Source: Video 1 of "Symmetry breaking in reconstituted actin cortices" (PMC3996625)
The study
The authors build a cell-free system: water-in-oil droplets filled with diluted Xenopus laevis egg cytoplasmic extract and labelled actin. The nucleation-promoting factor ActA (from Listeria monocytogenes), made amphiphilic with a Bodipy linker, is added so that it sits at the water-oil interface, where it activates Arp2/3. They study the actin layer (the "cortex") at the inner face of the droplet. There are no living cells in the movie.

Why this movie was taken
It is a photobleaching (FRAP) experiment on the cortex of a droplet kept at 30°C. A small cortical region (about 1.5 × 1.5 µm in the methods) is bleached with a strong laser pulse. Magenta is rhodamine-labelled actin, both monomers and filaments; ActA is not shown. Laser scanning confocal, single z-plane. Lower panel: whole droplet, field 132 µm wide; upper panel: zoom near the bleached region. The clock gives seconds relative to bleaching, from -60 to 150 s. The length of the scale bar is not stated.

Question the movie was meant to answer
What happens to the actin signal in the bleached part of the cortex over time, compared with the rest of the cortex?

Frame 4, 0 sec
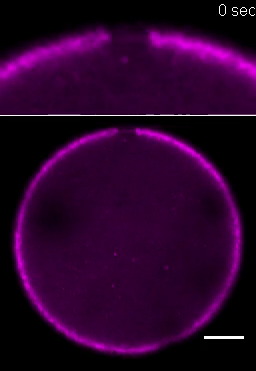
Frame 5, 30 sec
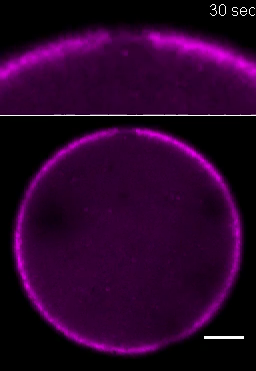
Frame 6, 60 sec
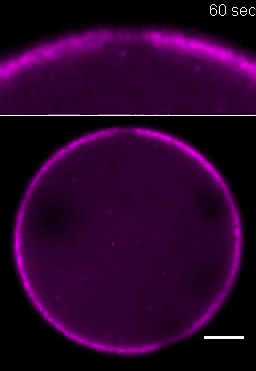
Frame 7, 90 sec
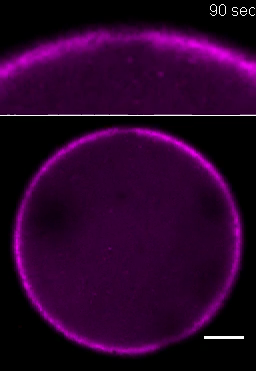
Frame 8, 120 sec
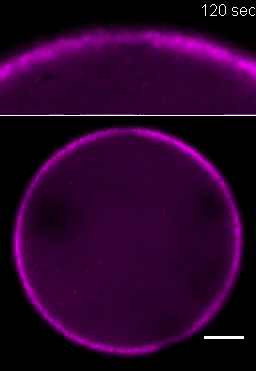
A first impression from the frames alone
Signal returns through the whole depth of the layer instead of as an outer band moving inward. Seen: the returning band has about the same thickness and peak depth as the cortex before bleaching, with no bright outer rim over a dark inner remnant. Established: ActA at the interface should place Arp2/3 activation at the outer edge, and surface-nucleated networks in other systems often push older network away from the nucleator. Inference: assembly at the interface may be combined with exchange deeper in (growth at free ends, severing and re-elongation, or ActA-bound complexes carried inward), or inward transport crosses the layer in less than the 30 s sampling interval.

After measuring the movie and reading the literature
Bleached actin layer refills without a visible front
In one droplet, fluorescence came back at nearly the same rate at every depth of a bleached artificial actin layer, with a slight early lead at the outer side, and not as a slow front moving in from the surface; a second droplet was too blurred to decide.

The droplet makes its actin layer from ActA held at the water-oil surface. If actin entered only there and moved inward slowly, a bleached patch should refill as an outer rim first. The first reader saw no rim. Which mechanism is at work cannot be tested here: that needs faster, sharper imaging and labelled ActA or Arp2/3.

What can be measured is depth. I straightened the zoomed cortex and followed recovery at each depth, normalised by unbleached cortex at the same depth. In Video 1, one bleach event, recovery was 0.18-0.20 at all depths by 30 s, 0.31-0.35 by 60 s and 0.37-0.45 by 90 s. To ask whether a front would have been noticed, I imposed one on intact stretches of the same frames. For layers of 0.3 to 1.5 um it moved the signal outward by 0.23-0.46 um; the real patch moved 0.05-0.16 um, whichever registration was used.

Several measurements count against perfectly even recovery. The raw shifts, 0.11-0.14 um, lie just outside the range given by uniform dimming of intact windows; the returning band is narrower than before (2.9-3.2 against 3.4 um); without flank normalisation the outside leads at 60 s. This lean could be a minority interface-first part or misregistration, since one pixel shifts the result by 0.11-0.33 um.

Video 3, a cap at 20 C, does not decide. Its shifts, -0.07 to -0.14 um, overlap the front predictions of -0.09 to -0.29 um. So the claim rests on 1 of 2 bleach events, and on one droplet.

For that droplet, exchange through the layer is the likeliest explanation, by inference. Fast inward passage with slowed assembly remains open: the authors suspect photodamage, and ActA itself refills between 30 and 220 s. So does blur as large as the layer. The caption's scale also disagrees by about 1.6-fold with Fig. 1E.

The paper shows this movie (Fig. 1E) and plots its average recovery (Fig. 1-S2); I found no depth analysis in the passages and figures opened. The distinction between a sweeping front and recovery everywhere is established for lamellipodia: PMC4213442 reports simultaneous Arp2/3 recovery throughout, and PMC9252579 models distributed turnover by severing and annealing. My searches of open titles and abstracts showed no depth-resolved bleaching of an interface-nucleated cortex. This is at most a new case of known behaviour, close to the resolution limit.

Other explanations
1. Slow interface-first treadmilling. Predicts -0.30 to -0.46 um in Video 1 for the best-fitting layers; observed -0.05 to -0.16. Disfavoured in Video 1 but not in Video 3 (observed -0.07/-0.14/-0.11 raw; predicted -0.09 to -0.29 depending on thickness). For: the slight outward lean and narrower band. About 0.12.
2. Inward passage faster than 30 s, with slow filling because assembly was damaged or ActA refills slowly. Against: an undamaged fast passage should have nearly completed recovery by 30 s, but it is 0.19. For: the authors suspect photodamage and ActA refills between the 30 and 220 s images. Not excluded; cannot be tested here. About 0.2.
3. Depth not resolvable: blur about as large as the layer, and the paper says spinning-disk droplets were usually imaged at about 1/3 height because of refraction. This already removes Video 3 as evidence. About 0.2 as the whole explanation in Video 1.
4. Dye dark-state recovery or entry from the sides: flat recovery along the arc argues against side entry; dye recovery untested. About 0.03.

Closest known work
Nearest, opened by keyword: PMC4213442. Same: it separates a front sweeping from the membrane (convective) from recovery everywhere (reactive), and finds Arp2/3 (ARPC4) recovering simultaneously throughout B16-F1 lamellipodia. Differs: living cells, a flat network. Left as new: only the application to an ActA-nucleated cortex in an extract droplet, in one event.
PMC9252579, opened by keyword: model of severing and annealing giving distributed turnover in lamellipodia, with a review of FRAP evidence. Same mechanism class; no droplet cortex.
PMC7148320, abstract only: FRAP of a reconstituted, globally treadmilling dense network; its abstract does not describe an interface-nucleated cortex.
PMC3281045, abstract only: growth cones, barbed ends concentrated at the edge, depolymerisation distributed; a contrasting mode of assembly.

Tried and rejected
First look suggested a thin outer band, opposite to the first reader; most of the lead went after normalising by the flanks at each depth, whose inner tails also fade, but a small outward lean remained. First circle fit rejected (rms 10 px). Exponential layer fitted badly (rms 22-24). Local registration on near flanks did not remove the scatter (Video 1 -0.16/-0.05/-0.12) and gave an implausible 0.29 um jump in Video 3 at 90 s, turning its shift to +0.15. Repeating the Video 3 prediction with its own recovered fractions and several thicknesses removed it as support.

